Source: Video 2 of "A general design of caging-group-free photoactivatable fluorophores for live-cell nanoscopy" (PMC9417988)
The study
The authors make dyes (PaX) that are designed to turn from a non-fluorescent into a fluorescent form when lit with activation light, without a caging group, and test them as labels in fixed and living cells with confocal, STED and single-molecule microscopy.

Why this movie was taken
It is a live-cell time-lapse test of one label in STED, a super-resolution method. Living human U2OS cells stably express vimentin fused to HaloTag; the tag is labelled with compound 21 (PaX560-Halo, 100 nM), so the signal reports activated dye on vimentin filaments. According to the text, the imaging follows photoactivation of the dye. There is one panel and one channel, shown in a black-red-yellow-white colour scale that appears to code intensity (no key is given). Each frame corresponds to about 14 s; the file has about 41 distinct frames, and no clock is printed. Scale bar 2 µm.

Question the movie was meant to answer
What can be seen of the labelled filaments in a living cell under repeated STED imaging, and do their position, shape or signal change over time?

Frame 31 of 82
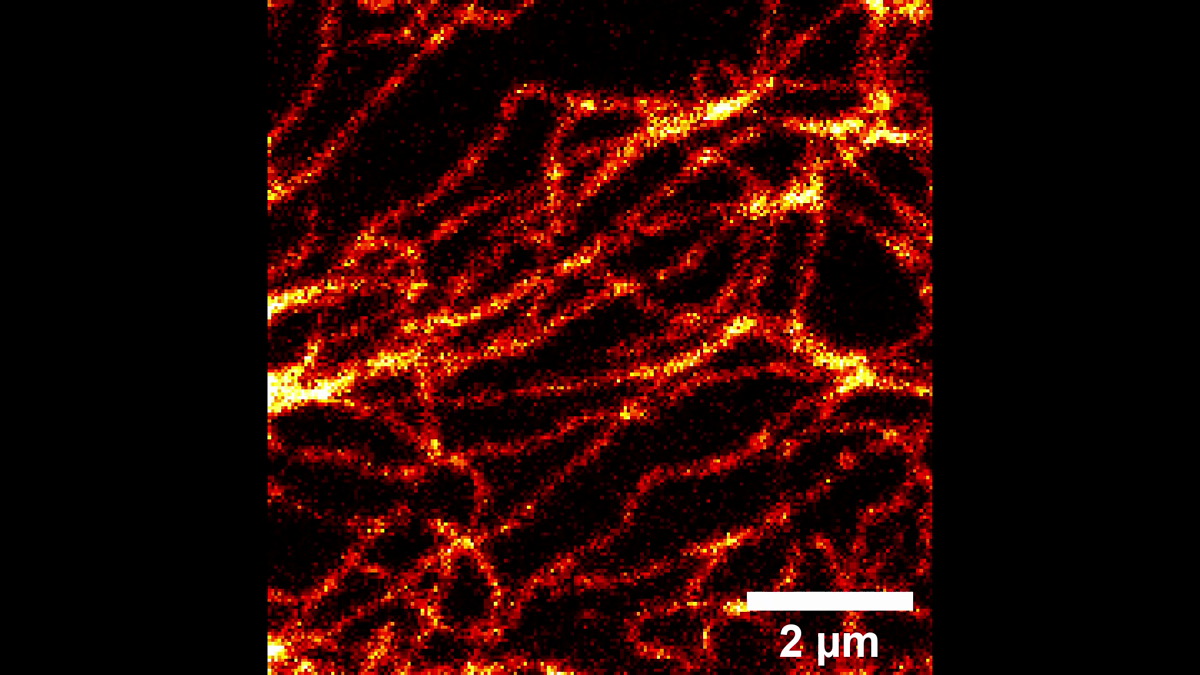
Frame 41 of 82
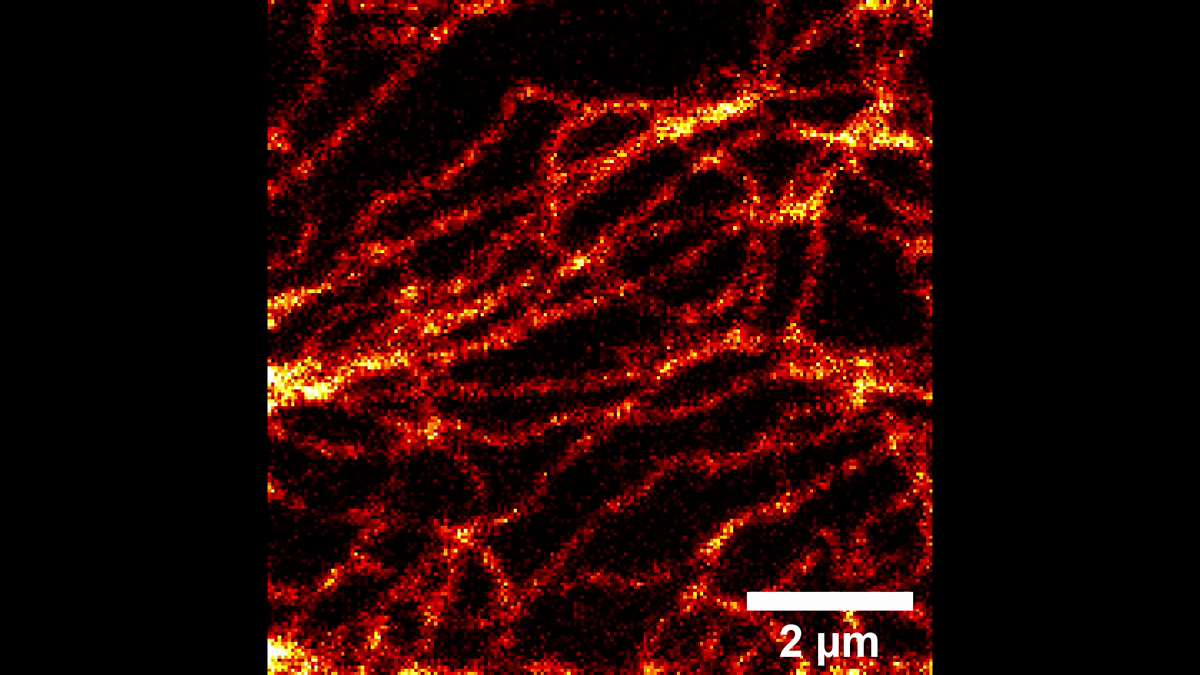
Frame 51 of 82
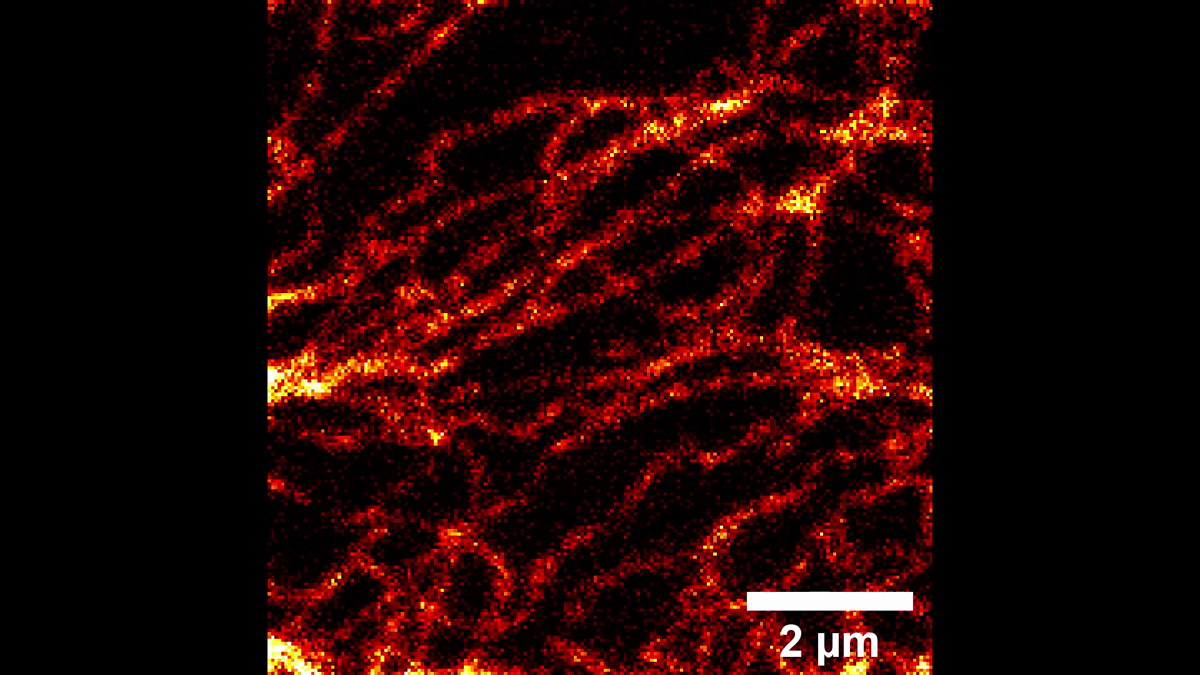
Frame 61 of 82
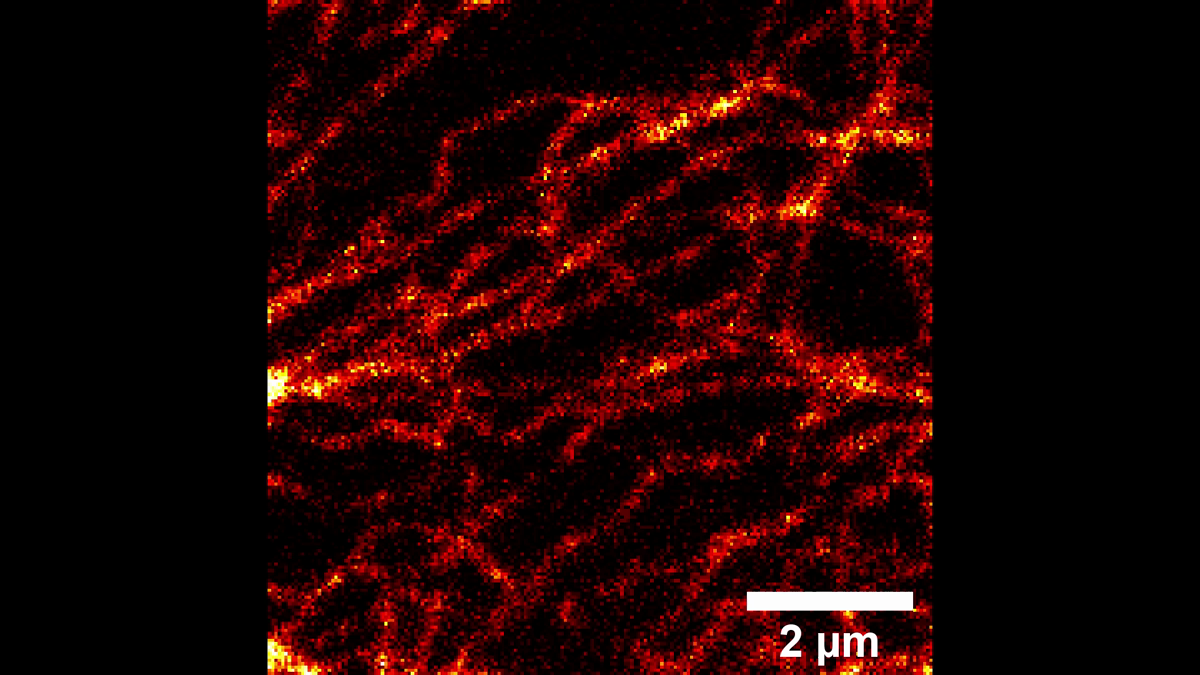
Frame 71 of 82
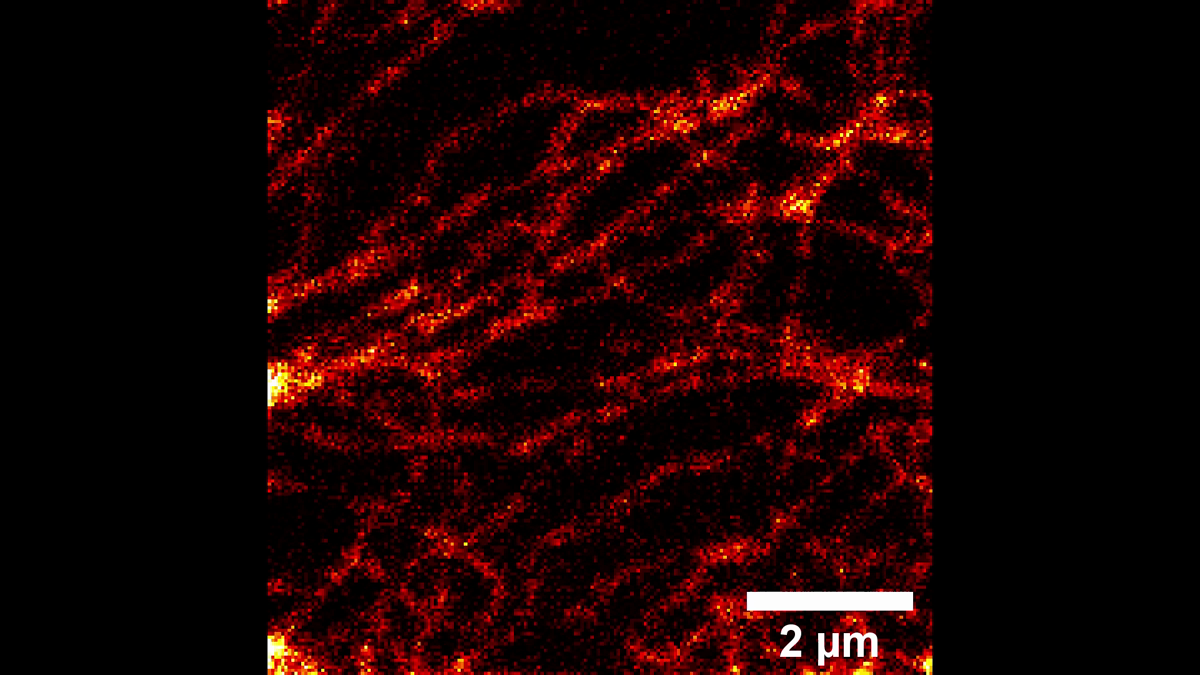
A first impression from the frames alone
A sharp filament corner disappears and another appears about 1.2 µm along the same strand, with a stop at or before the new site. Seen: the hook near the upper bundle stays in place from the early scans to about frame 44-46. By frame 49 it has flattened and a new corner lies about 1.2 µm nearer the left-hand cables, where it repeatedly softens and re-forms until near the end. Established: vimentin filaments can couple to microtubules and motors and are flexible, so a corner needs a local point of force. Inference: the contact point may have been carried or slipped along the filament and caught again at a discrete site. Alternatively, slack passed between two fixed contact sites. A hold-jump-hold pattern differs from the continuous wobble of neighbouring strands.

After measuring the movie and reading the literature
A vimentin bend vanishes; another forms nearby
On one vimentin strand in one living cell, a sharp bend that had stayed in place for about five minutes softened, and a second bend appeared about one micrometre away within one 14-second interval, while the strand moved sideways only about 0.2-0.3 micrometres and did not measurably slide along its own length.

What is missing comes first. Only vimentin is labelled, scans are about 14 s apart, and there is no drug or low-light control. The cause is therefore untested. The event was seen once, on one strand in one cell; the paper's other movie shows mitochondria.

The strand runs from an upper bundle to cables on the left. Each scan appears twice in the file, so frames 45 and 47 are consecutive. One sharp bend near the bundle is the stronger in 23 of 23 scans to frame 45; a bend 1.05 µm away is the stronger in 13 of 15 scans from frame 47 to 75. The first softens over several scans (64, 53, 44, 30, 17 degrees), while the second rises from 26 to 73 degrees in one interval.

It is the same strand. Signal leaves the old path as it fills the new one, and the bright-dark pattern along the strand is the same before and after (r = 0.91 at 0.01 µm lag), whereas simulated uniform filaments show almost no match between scans. This also shows that the strand did not slide lengthwise by more than about 0.05 µm.

The real movement is modest: at most 0.19 µm sideways in the key interval, about 0.3 µm over several scans. That step is only third or fourth of 40. The new bend wanders about twice as much as the old, the old site keeps some curvature, and frame 59 has a moderate bend in between. Simulations show that single post-switch scans can be misjudged, so the claim rests on the series. Five of 215 image tiles change as strongly at some time, four of them elsewhere.

A bend travelling along the strand would have been detected had it paused midway: simulated midway bends were found in 40 of 40 runs. None was seen at frames 45-51, and a concave bend already lay beside the future site. I therefore favour loss of constraint at one place and sideways deflection at another. A contact slipping quickly over the stationary strand remains possible, as does ordinary relaxation of a slack strand.

The contrast with wobbling neighbours is not supported: of three usable controls, none switches and two also hold bends.

The paper mentions only cell dynamics; figures and supplements opened show still vimentin images. Confined vimentin motion with modelled jumps is published for U2OS cells. What remains new is this single, directly seen relocation of a bend.

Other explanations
1. One contact or cargo slides along the strand and takes the bend with it, ~10%. For: marks do not move, as expected if a contact slips over a stationary strand. Against: weak coexistence of both bends, no intermediate at f45-51, curvature already present at the destination. Untested: a slide inside one 14 s gap needs only >=0.075 µm/s.
2. Ordinary fluctuation and relaxation of a slack strand, with no contact at the new site, ~20%. For: the step is only 3rd-4th of 40; the new bend wanders; lower control strand had 9 of 40 steps above 0.19 µm. Against: ~5 min hold, then 13 of 15 scans in the new state.
3. Two strands exchanging focus, ~1%. Against: same brightness pattern before and after, r = 0.91; complementary path signals.
4. Drift, scan distortion, duplicated frames, tracing error, ~2%. Against: small drift, regular duplicates, change visible by eye.
Remaining ~2%: other. Light damage as the trigger is compatible with all of 1-2 and the best explanation and cannot be tested: mean signal falls 86.0 to 29.1.

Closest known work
Nearest: PMC12127793 (opened), MoNaLISA nanoscopy of vimentin in live U2OS cells. Same: protein, cell type; lateral motion corralled (~80 nm) over seconds, and minute-scale motion modelled as confinement interrupted by directed jumps through cross-linked networks. Left as new here: one directly seen case in which a bend leaves one site and forms at another on the same strand without measurable sliding; I did not find this in the passages read.
PMC4790857 (opened, passages): microtubules bend by contour transport towards transient pinning points and relax on release. Differs: microtubules, and contour transport, which is not seen here.
PMC12989643 (opened, passages): review proposing intermittent vimentin-microtubule contacts and organelle coupling; no such event in the passages read.
PMC12237251 (opened, passages): artificially recruited motors pull vimentin networks.
PMC10505911 (not opened, abstract only): RNF26 links perinuclear vimentin to ER; a candidate contact only.

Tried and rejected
Drift, two-strand exchange, strand pulled lengthwise through the bends by more than about 0.05 µm, large strand jump. A first mark test and first simulation had a contaminated null and overlapping windows; both were redone in a check.
The claim that neighbours wobble continuously is not supported: of 5 control strands traced, 2 were discarded (scale bar and fading; path through a junction). Of 3 usable, 0 switch, 2 hold broad bends through the movie and 1 stays straight in its interior; its end bends are tracing artefacts. An earlier third control trace switched paths.
My first report said some of the 5 equally changing tiles lay on this strand: it is 1 of 5. It also said marks were too noisy to test; they were not.
Searches found no printed vimentin bend transfer.

